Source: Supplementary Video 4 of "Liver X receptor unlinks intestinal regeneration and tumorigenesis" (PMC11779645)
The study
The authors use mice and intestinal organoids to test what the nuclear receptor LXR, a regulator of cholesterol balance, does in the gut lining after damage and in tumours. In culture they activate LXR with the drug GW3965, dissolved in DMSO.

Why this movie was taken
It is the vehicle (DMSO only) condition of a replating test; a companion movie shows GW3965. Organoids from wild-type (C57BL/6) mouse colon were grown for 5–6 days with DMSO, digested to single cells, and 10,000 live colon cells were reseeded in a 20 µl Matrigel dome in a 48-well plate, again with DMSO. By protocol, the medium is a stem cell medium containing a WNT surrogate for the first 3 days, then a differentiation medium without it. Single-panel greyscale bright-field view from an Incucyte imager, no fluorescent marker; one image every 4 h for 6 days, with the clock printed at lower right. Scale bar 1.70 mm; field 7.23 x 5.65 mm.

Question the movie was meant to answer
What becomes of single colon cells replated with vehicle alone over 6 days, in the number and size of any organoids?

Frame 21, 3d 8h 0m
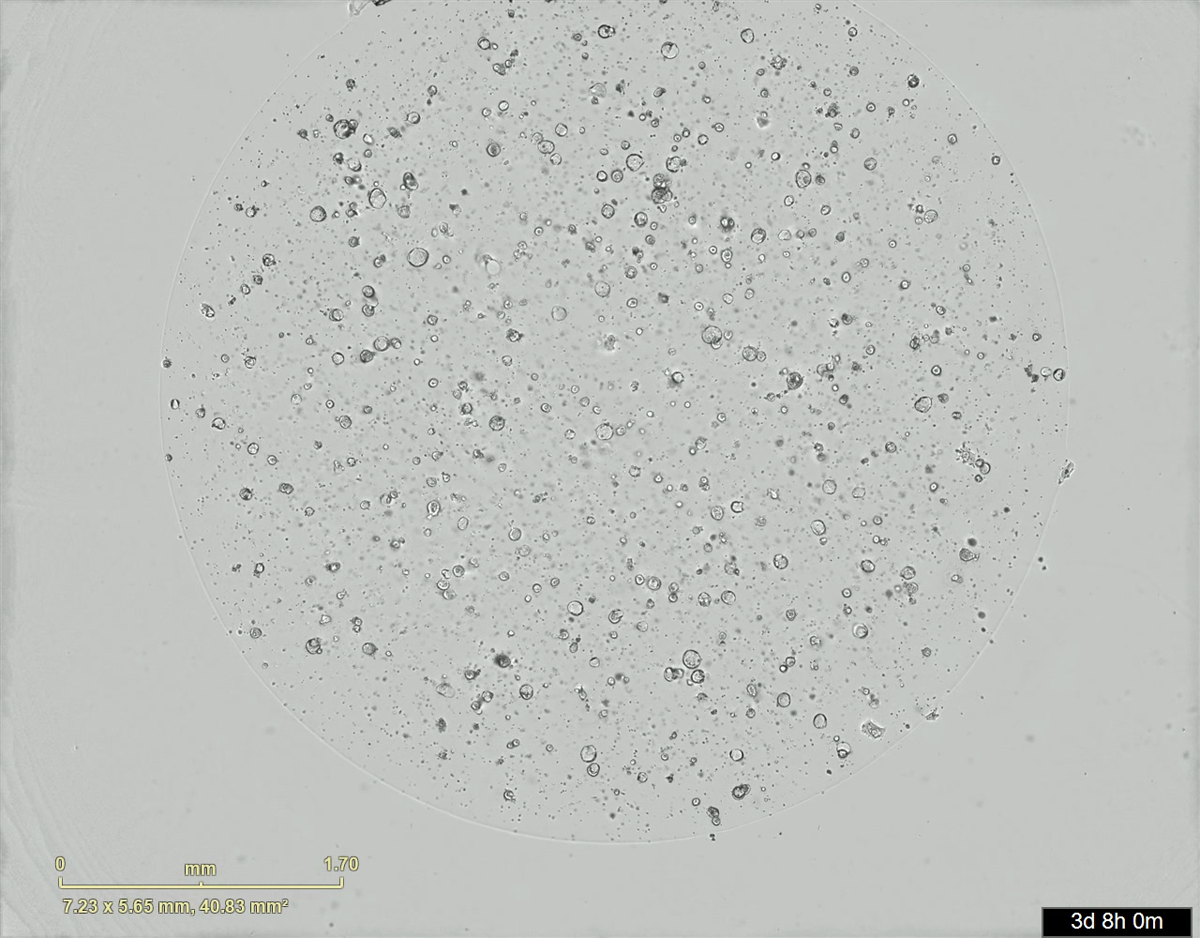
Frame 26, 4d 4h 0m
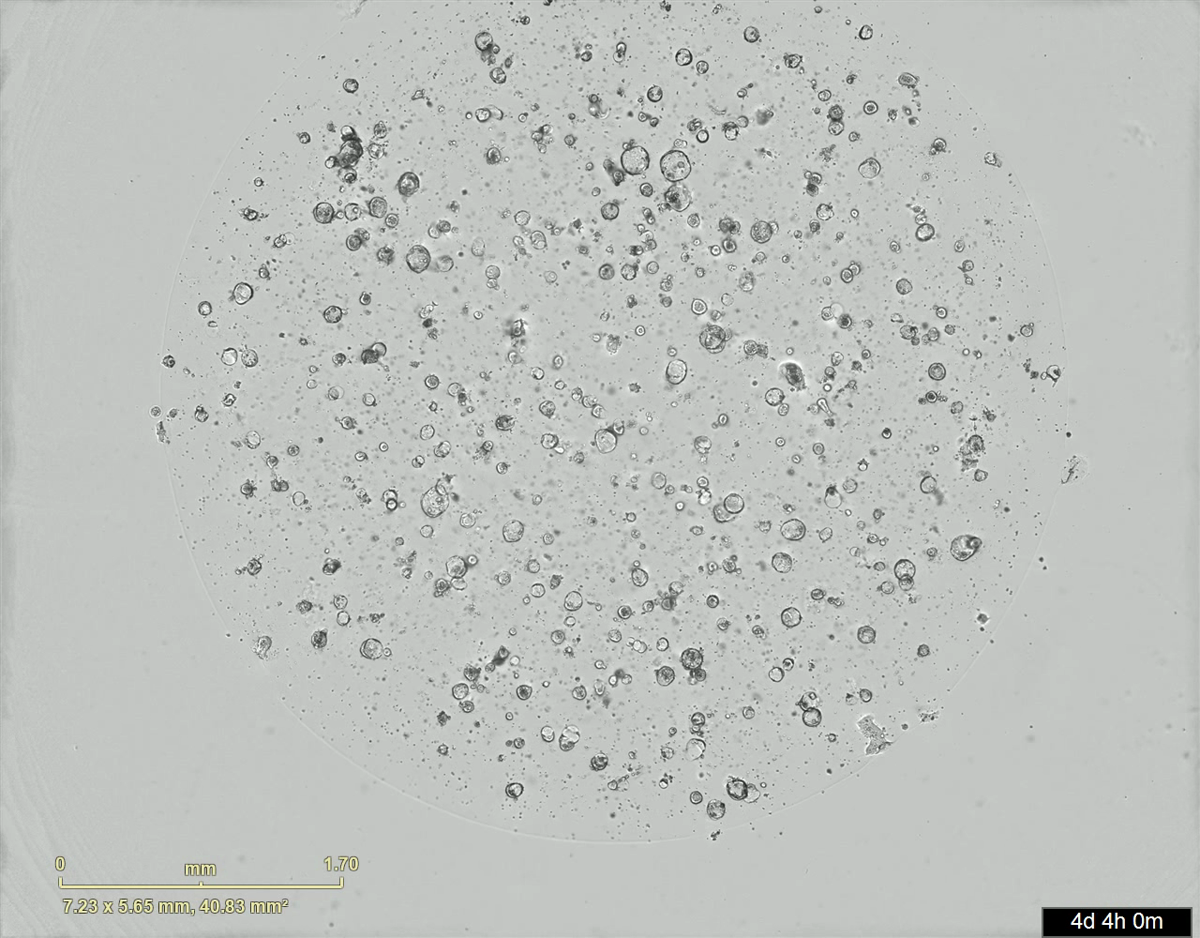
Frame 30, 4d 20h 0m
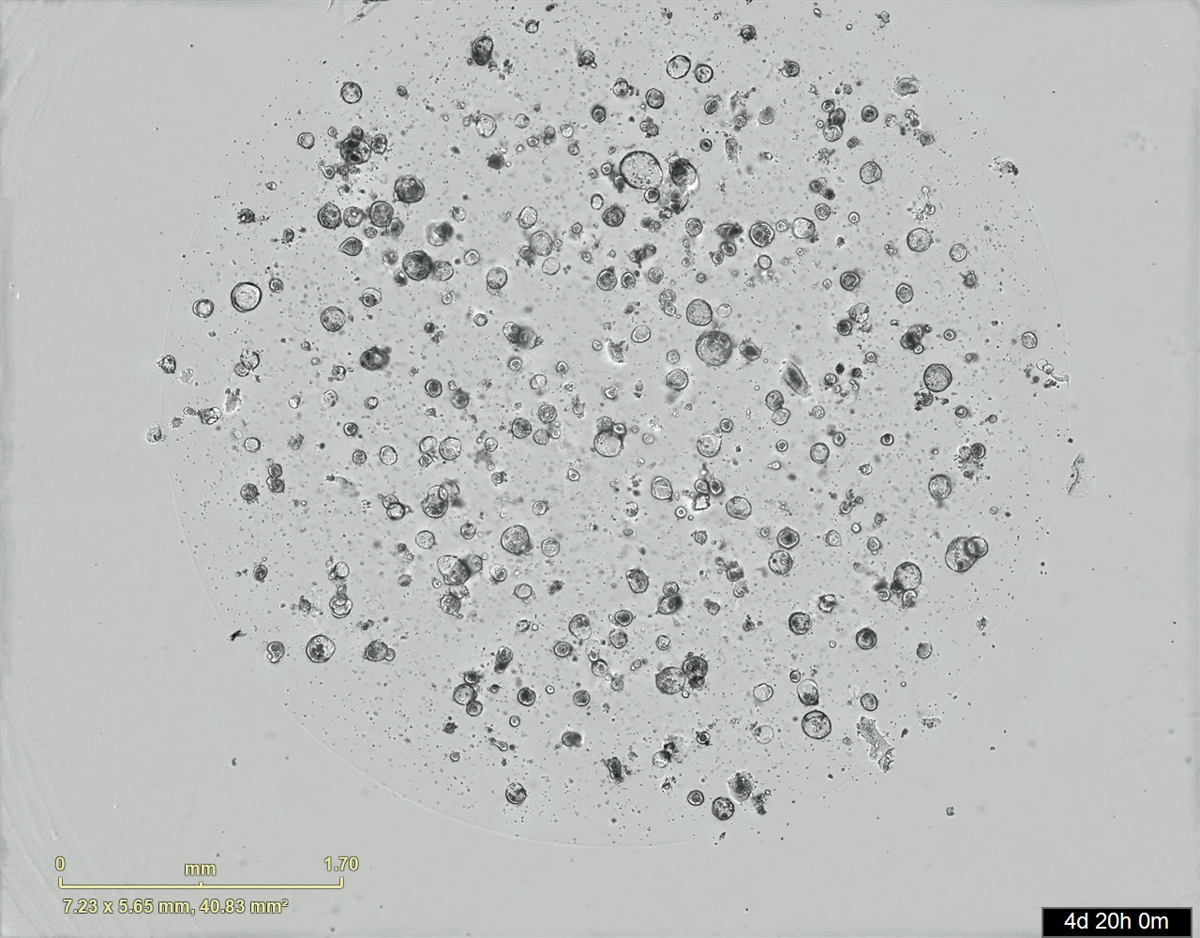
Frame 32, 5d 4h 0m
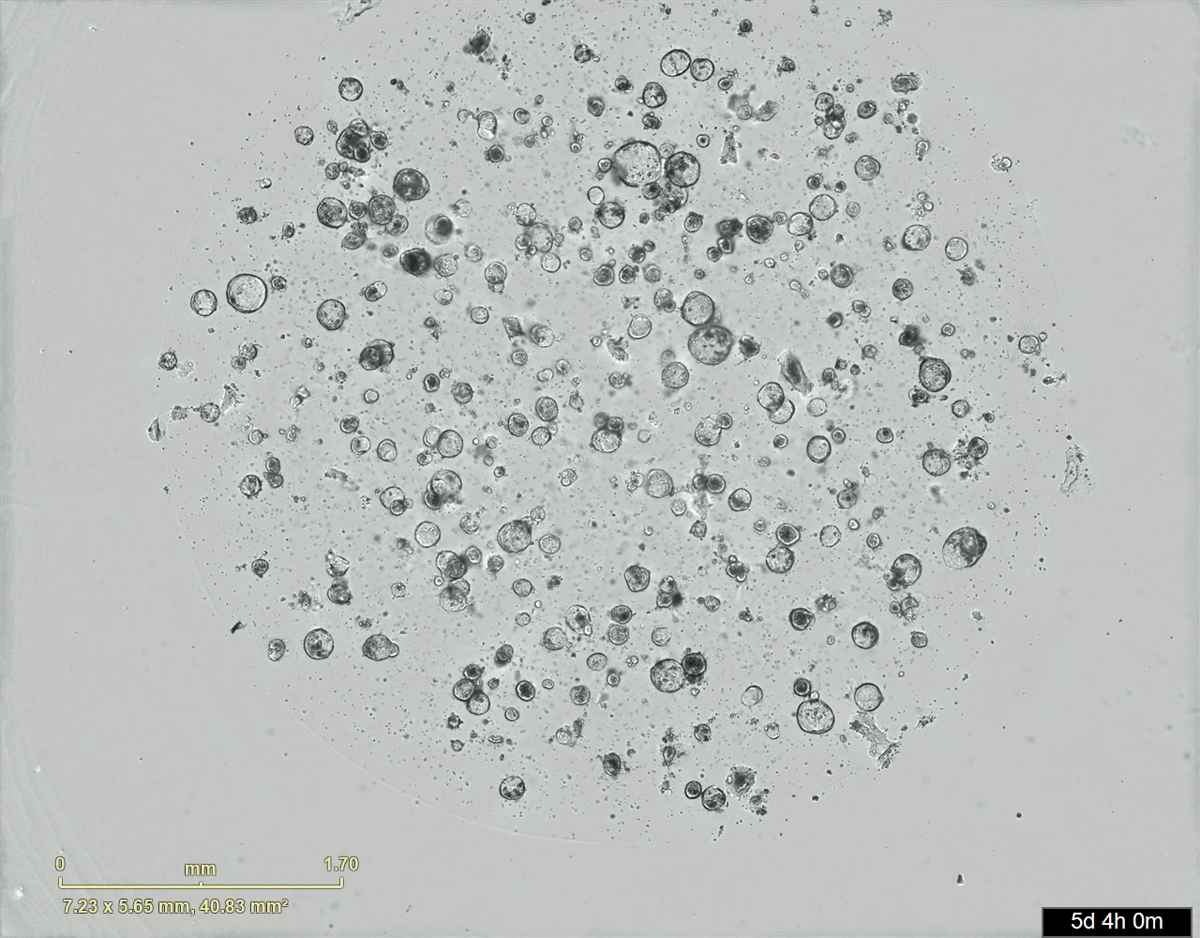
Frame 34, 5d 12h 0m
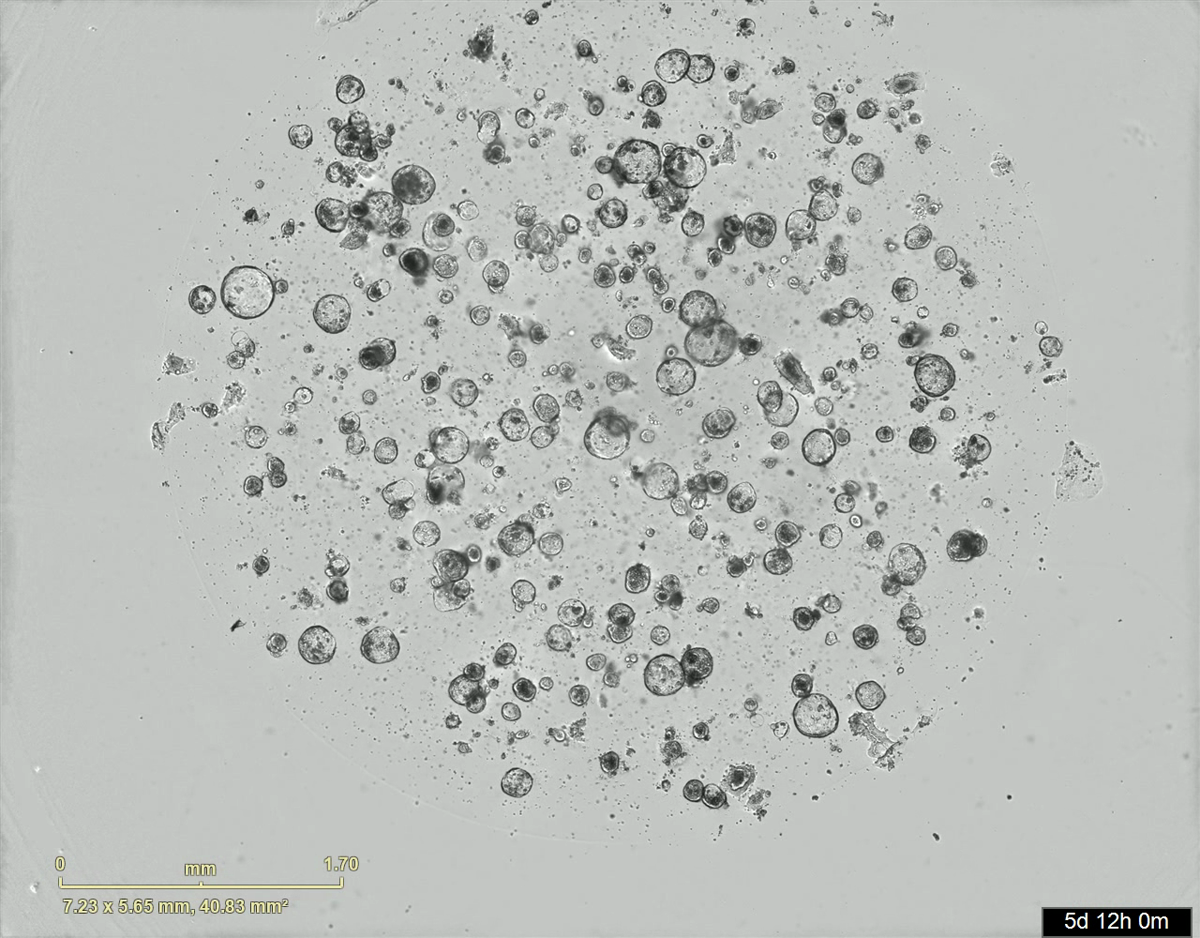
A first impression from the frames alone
Early size leaders are largely overtaken; final giants come from initially unremarkable organoids. Seen: several early leaders collapse, flatten or turn mottled or compact. The large cyst upper-left of centre ends dark and compact. A bright refractile cyst near it at 2d 20h-3d 0h is only a pale streak by 3d 8h. The organoids that reach 300-420 µm were not prominent on day 3. Inference: early inflation may reflect low tension, clump origin or interface position rather than lasting regenerative capacity, so an early size readout could misrank organoids and treatments. Selective attention to conspicuous early cysts could exaggerate this.

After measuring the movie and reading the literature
Early organoid size only weakly predicts final size
In one dish of mouse colon organoids grown from single cells, being among the biggest on day 3 was a real but slight advantage for day 6 (3 of the top 10 stayed in the top 10, 8 of 10 ended above average), mainly because all organoids are still close in size then and later grow at variable rates.

Two tests the finding needs cannot be run here: replating picked early and late leaders, and measuring tension, cell number or depth. Two others came out against parts of it: early leaders do better than average, and the drug wells are not misranked early.

The reader thought day-3 leaders are largely overtaken and that the giants of day 6 start out ordinary. I followed individual organoids by ring detection and linking, checked the DMSO tracks by eye, and traced 17 hand-listed giants back to day 3.

Being large early is a slight advantage. Among 85 checked organoids, day-3 rank predicts day-6 rank at Spearman 0.26 (about 0.05-0.45), or 0.38 after averaging frames. Seven of the ten leaders leave the top ten, but eight of ten still end above the median. Only 2 of 17 giants were in the day-3 top 20; 6 of 17 were in the top quartile of rings and 7 of 17 below the median. So 'initially unremarkable' fits many, not all. The named collapses are real: the upper-left cyst ends compact, and the largest day-3 cyst collapses in four hours, refills, then turns mottled. The pale-streak cyst cannot be identified securely.

The GW3965 well agrees in direction (0.42, n=49), with leaders keeping more of their lead (7 of 14 top-quartile versus 7 of 35 others became very large). Small-intestine organoids in Video 1 shrink and bud, so are not comparable.

Why is day 3 a poor predictor when day 4 gives 0.58? I first suspected the medium switch. A size-matched test argues otherwise: rings of 4-8 px keep their order equally poorly over 24 h whenever one starts (0.40 from day 3, 0.47 from day 4). Order looks unstable because sizes are still bunched, and variable growth then spreads them. Shrinkage steps are more frequent at f19-22 (42 of 235 versus 34 of 518), which the switch, handling or ring error could explain. That fluid rather than cell number sets early size is untested.

The paper plots counts and total area only. Nearest in print: colorectal cancer organoids sorted by size on day 3, whose total area converges by day 8, and early collapse of rapidly expanding mouse colon organoids. Established pancreas organoids show strong initial-final correlation. What remains new is a rank figure for one well per condition: useful as a caution, otherwise ordinary.

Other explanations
1. Measurement error on small rings: consecutive day-3 frames agree at 0.74 (85 tracks), so correction gives only about 0.35. A contributor (about 50%), not the whole (15%).
2. Tracking loss: 38 of 123 dropped; rho 0.26 curated vs 0.21 uncurated. Lost fast movers and collapsed cysts could bias either way; 10% as main cause.
3. Day-3 medium switch (WNT surrogate, Y-27632, nicotinamide withdrawn) reshuffles the order. The size-matched test came out against it: stability from day 3 is no lower than from day 4 (0.40 vs 0.47, overlapping intervals). Extra shrinkage at f19-22 is the only support. No unswitched well exists. 10%.
4. Fast expanders collapse: growth days 3-4 versus 4-6 correlates -0.14 DMSO, +0.13 GW; some cases only. 10%.
5. Low tension, clump origin, interface position: no tension, cell-number or depth data; not testable here.
6. Lasting regenerative capacity differing from early size: needs replating of picked organoids; cannot be run.
7. Early readouts misrank treatments: came out against; the paper's area curve has GW3965 above DMSO from about day 2 to day 6.

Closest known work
Nearest: PMC13193477 (opened, passages): mouse colorectal cancer organoids sorted by size 3 days after passage; smaller ones grew faster and total area converged by day 8. Same: early size advantage fades. Differs: tumour line, size-sorted wells.
PMC13534601 SWIFT (opened, passages): single mouse colon organoids tracked in bright-field; 'rapidly expanding organoids tended to collapse earlier'. Same tissue and theme; no size-rank correlation in the passages read.
PMC7903752 Hof 2021 (opened, passages): inflation-collapse oscillations, commoner in small organoids; yet initial and final areas correlate strongly (R2 0.74, 0.87) in pancreas and cholangiocarcinoma organoids, versus R2 0.06 (log radius) here.
PMC8956720 (opened, passages): nearly 3500 tracked cancer organoids; starting size altered growth over 48 h.
Left as new: only the rank figures for normal colon single-cell cultures in these two wells.

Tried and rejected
FFT circle detection: many false circles. Greedy ring tracker: lost moving cysts. Weighted correlation with an upsampled small-object sample: -0.02, but that sample was happened-upon rich in later giants and only partly curated; adding the same sample unweighted gave 0.18 (n=108), with 1 of the top 10 retained (0.9 expected). Automated end-deduplicated values fall to 0.11 for radius >=5 px and rise to 0.45 with all objects. Day-5 plate movement: no shrinkage peak at f30-31 (6%). Fast-expander-collapses rule: no clear correlation. DMSO-GW difference in rho: -0.16 to 0.46, unresolved. My own earlier reading that days 3-4 are a special reshuffling window: failed the size-matched test.

